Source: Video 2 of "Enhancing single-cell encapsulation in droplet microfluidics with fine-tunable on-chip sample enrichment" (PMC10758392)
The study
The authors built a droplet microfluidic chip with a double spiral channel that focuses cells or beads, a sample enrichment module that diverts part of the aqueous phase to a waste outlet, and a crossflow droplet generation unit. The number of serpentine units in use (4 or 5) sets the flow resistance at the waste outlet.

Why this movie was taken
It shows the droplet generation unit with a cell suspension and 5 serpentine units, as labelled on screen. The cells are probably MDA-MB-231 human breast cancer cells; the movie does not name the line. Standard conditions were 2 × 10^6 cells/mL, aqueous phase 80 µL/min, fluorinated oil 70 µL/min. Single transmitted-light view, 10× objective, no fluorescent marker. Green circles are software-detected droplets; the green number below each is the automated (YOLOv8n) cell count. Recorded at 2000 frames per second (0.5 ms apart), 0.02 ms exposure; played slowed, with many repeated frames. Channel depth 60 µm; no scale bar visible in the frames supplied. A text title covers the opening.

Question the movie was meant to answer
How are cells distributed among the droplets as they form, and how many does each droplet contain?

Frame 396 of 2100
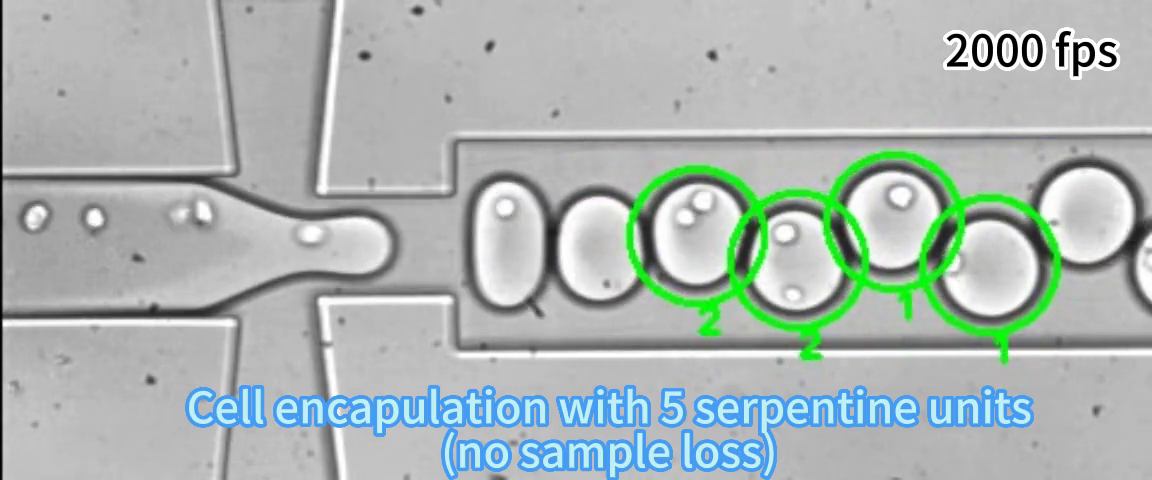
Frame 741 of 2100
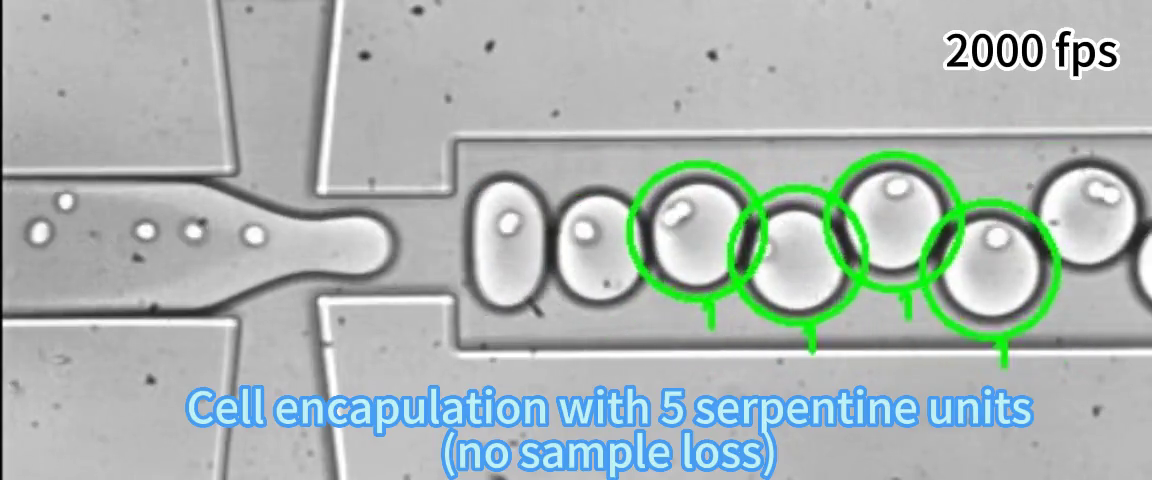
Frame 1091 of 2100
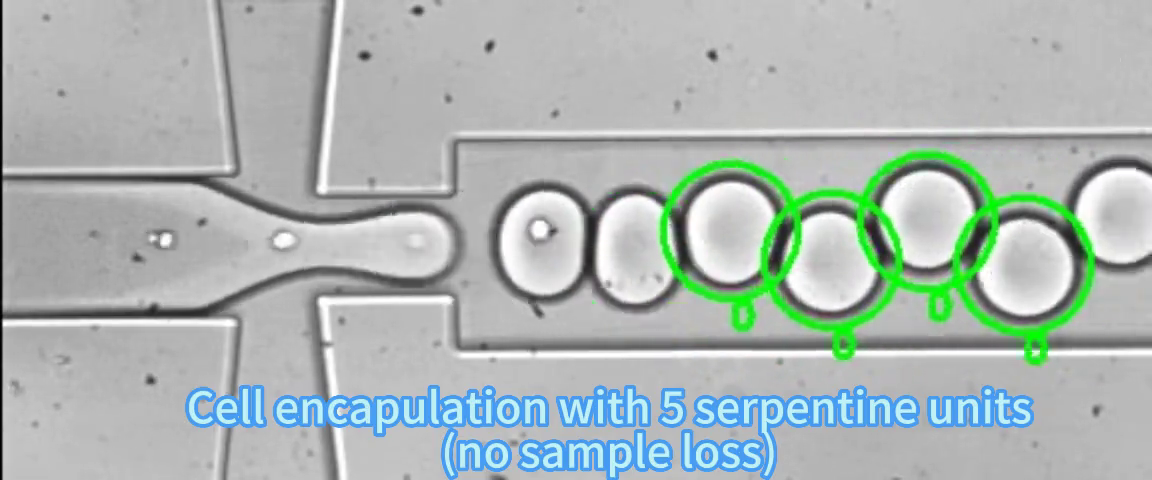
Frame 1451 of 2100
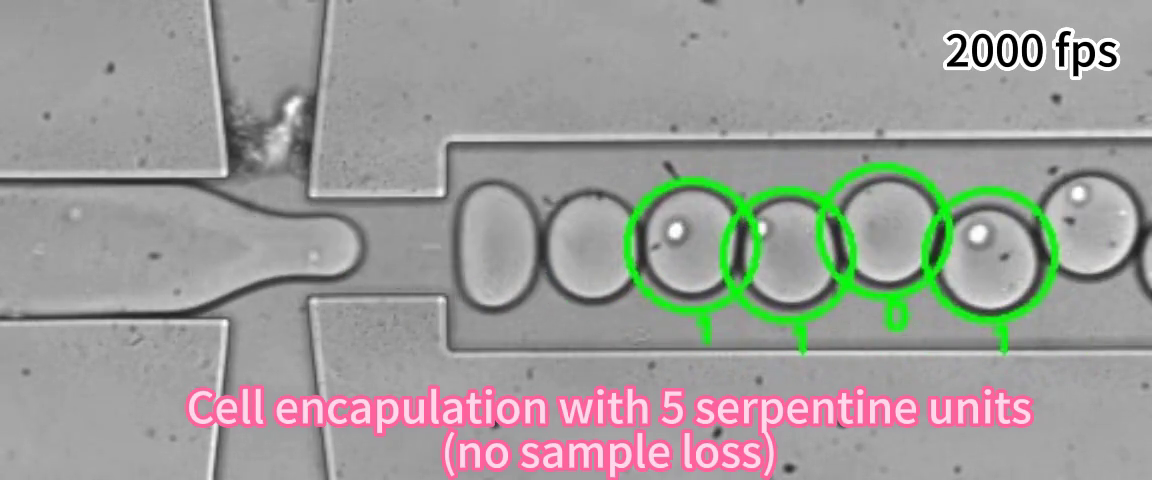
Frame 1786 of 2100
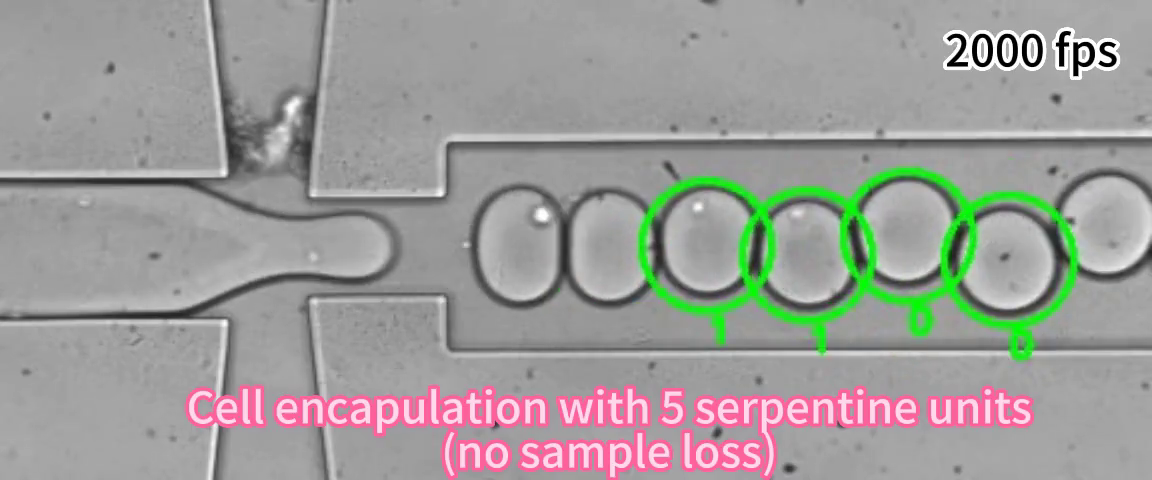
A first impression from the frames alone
The second recording's loading matches random removal of cells from the first recording's ordered stream. Seen: my counts are 27 empty, 91 single, 17 double and 1 triple of 136 droplets in the first recording, and 72, 39 and 2 of 113 in the second. Derived: if each cell in the first set is kept with probability 0.38/0.94 (about 0.40), 113 droplets should hold about 73 empties, 37 singles and 2 to 3 doublets, close to what was counted. Poisson loading at 0.38 predicts about 77, 29 and 6. Inference: the four-unit setting may not disorder the cells; it may remove individual cells from trains that are still spaced. Near-random loading would then come from vacancies, not from failed focusing. Some sparse cells still arrive at short separations (frames 1317, 1377, 1617), as expected from trains with missing members. Caveat: samples are small, consecutive droplets are not independent, and any strongly thinned stream approaches Poisson.

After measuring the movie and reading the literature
Cell loss empties droplets; randomness is unproven
In one four-unit recording 66 to 76 of 113 droplets were empty, which fits the authors' account of cells lost at an upstream fork, but these counts cannot show that cells are lost one by one at random, because a dilute bead stream with no visible loss gives the same statistics.

The test that would settle this, following cells past the fork and into droplets in one run, cannot be done: the fork is outside the movie. What follows rests on one 4-unit clip of 113 droplets and one published series of 500.

Cells leaving the spiral should run in single file, be concentrated at a fork and enter droplets singly. With four units the fork loses cells. The question is whether near-random loading means disordered cells or a still-ordered line with members removed at random.

The counts hold. Tracking recovered 136 and 113 droplets. I counted 27/90/18/1 in the dense clip and 76/34/3 to 66/44/3 in the sparse one, depending on ten dim bodies. Thinning the dense histogram reproduces the sparse one, with a modest advantage over Poisson (log ratio 1.3-4.4). The authors' 500 droplets are clearer: 3 doubles where thinning expects 6 and mean-matched Poisson 20 (log ratio 16). Their own Poisson curve looks close partly because it uses a mean of 0.407 rather than the observed 0.314.

The inference is weaker. A good fit does not identify removal. Dilute beads with no visible stream to waste give 363/135/2, where thinning expects 363/136/2. The dilute cell control, 381/111/8, is nearer chance and favours neither model, so this equivalence is shown for beads only. Movie gaps fit thinning, minimum spacing and even exponential spacing.

Constancy of loss is doubtful but unsettled. Published empties of 59, 64, 64, 78 and 81 per hundred exceed binomial variation (P 0.0015, 0.009 corrected), though supply drift would do the same. The movie does not confirm block loss: without its dense first 14 droplets P is 0.08-0.45, and upstream cells are if anything more even than thinning predicts (P 0.14-0.24; stronger under another block cut).

The parent stream is also uncertain. Beads rise from 0.85 to 1.24 per droplet on going to four units. Thinning that bead stream fits the movie but fits the 500 droplets less well (P 0.049), so retention near 0.4 is not secure.

Loss from a focused line is well supported but reported: Fig. 6a(iii) shows one line splitting, with cells at the fork tip, and the text blames collision and sample loss. The bead movie shows no thinning at four units.

Verdict: counts confirmed; vacancies in a focused stream likely and largely in the paper; independent cell-by-cell loss untested. The nearest paper is the source; what remains is a mean-matched statistic and an unexplained block variance.

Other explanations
1. A sparse stream with minimum spacing, not random loss. For: beads at 10^6/mL, 5 units, 363/135/2 of 500 against thinned 363/136/2 (fit P 0.99; Poisson P < 0.0001), with the line entering branch 1 only in Fig. 2e. Movie gaps (42 and 46) fit thinned trains (KS P 0.61, 0.19) and minimum spacing (0.54, 0.31) alike. Against: the matching cell control, 10^6/mL with 5 units, 381/111/8, is nearer chance and decides nothing (thinned P 0.09, Poisson 0.14, log ratio 0.3), so the equivalence is shown for one bead series, not for cells; input density was nominally equal in the two cell runs. That counts alone cannot separate these: 80%.

2. Poisson, or failed focusing. For: movie gaps do not exclude an exponential (P 0.13, 0.10); upstream counts do not either (P 0.08-0.13). Against: 3 doubles in 500 where 20 are expected; focused line in Fig. 6a(iii). 10%.

3. Block, slow or clump-gated loss. For: Table S11 blocks; cells at the fork tip. Against: movie and upstream tests above; supply drift would look the same, and beads at 10^6/mL with 4 units also drift (P 0.009, 0.05 after correction). 40%.

4. Wrong parent stream. Beads rise from 0.85 to 1.24 per droplet from 5 to 4 units. Thinning that bead 4-unit parent fits the movie (75.8/34.4/2.8 strict) but less well the 500 droplets (9.7 doubles expected, 3 seen, P 0.049). 50%.

5. Counting artefact from ten dim bodies: shifts the mean 0.35-0.44, does not reverse the result. 5%.

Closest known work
Nearest: PMC10758392 (opened, the source): same loading, same explanation by loss. Left as new: only the mean-matched comparison showing the 4-unit cells are sub-Poisson, and the block variance.
PMC8383763 (opened, passages): Dean-ordered trains whose length and pitch depend on concentration, with gaps between trains. Gaps come from dilution, not from a branch.
PMC10053877 (opened, passages): viscoelastic trains; aggregates break continuity and local concentration fluctuations spread arrival frequency. No branch loss or thinning model in the passages read.
PMC13038637 (abstract only, not opened): passive loading compared with Poisson.

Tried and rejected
Block loss from the second clip's dense start: not significant once the first 14 droplets are dropped. Upstream gaps as train memory: 43-47 cells, cannot separate models. Doubling of gap lengths: too few gaps. Lag-1, runs and longest empty run: compatible with thinning and Poisson. My first draft said any sparse spaced stream gives these counts; narrowed, since cells at 10^6/mL do not show it. Thinning the 2x10^6 bead histograms also fails for two other bead series (10^6/mL 4-unit P 0.009; 60 uL/min P 0.009). Beads were not hand-checked. Searches found no branch-loss thinning model in open papers; key ordering papers are outside this set.

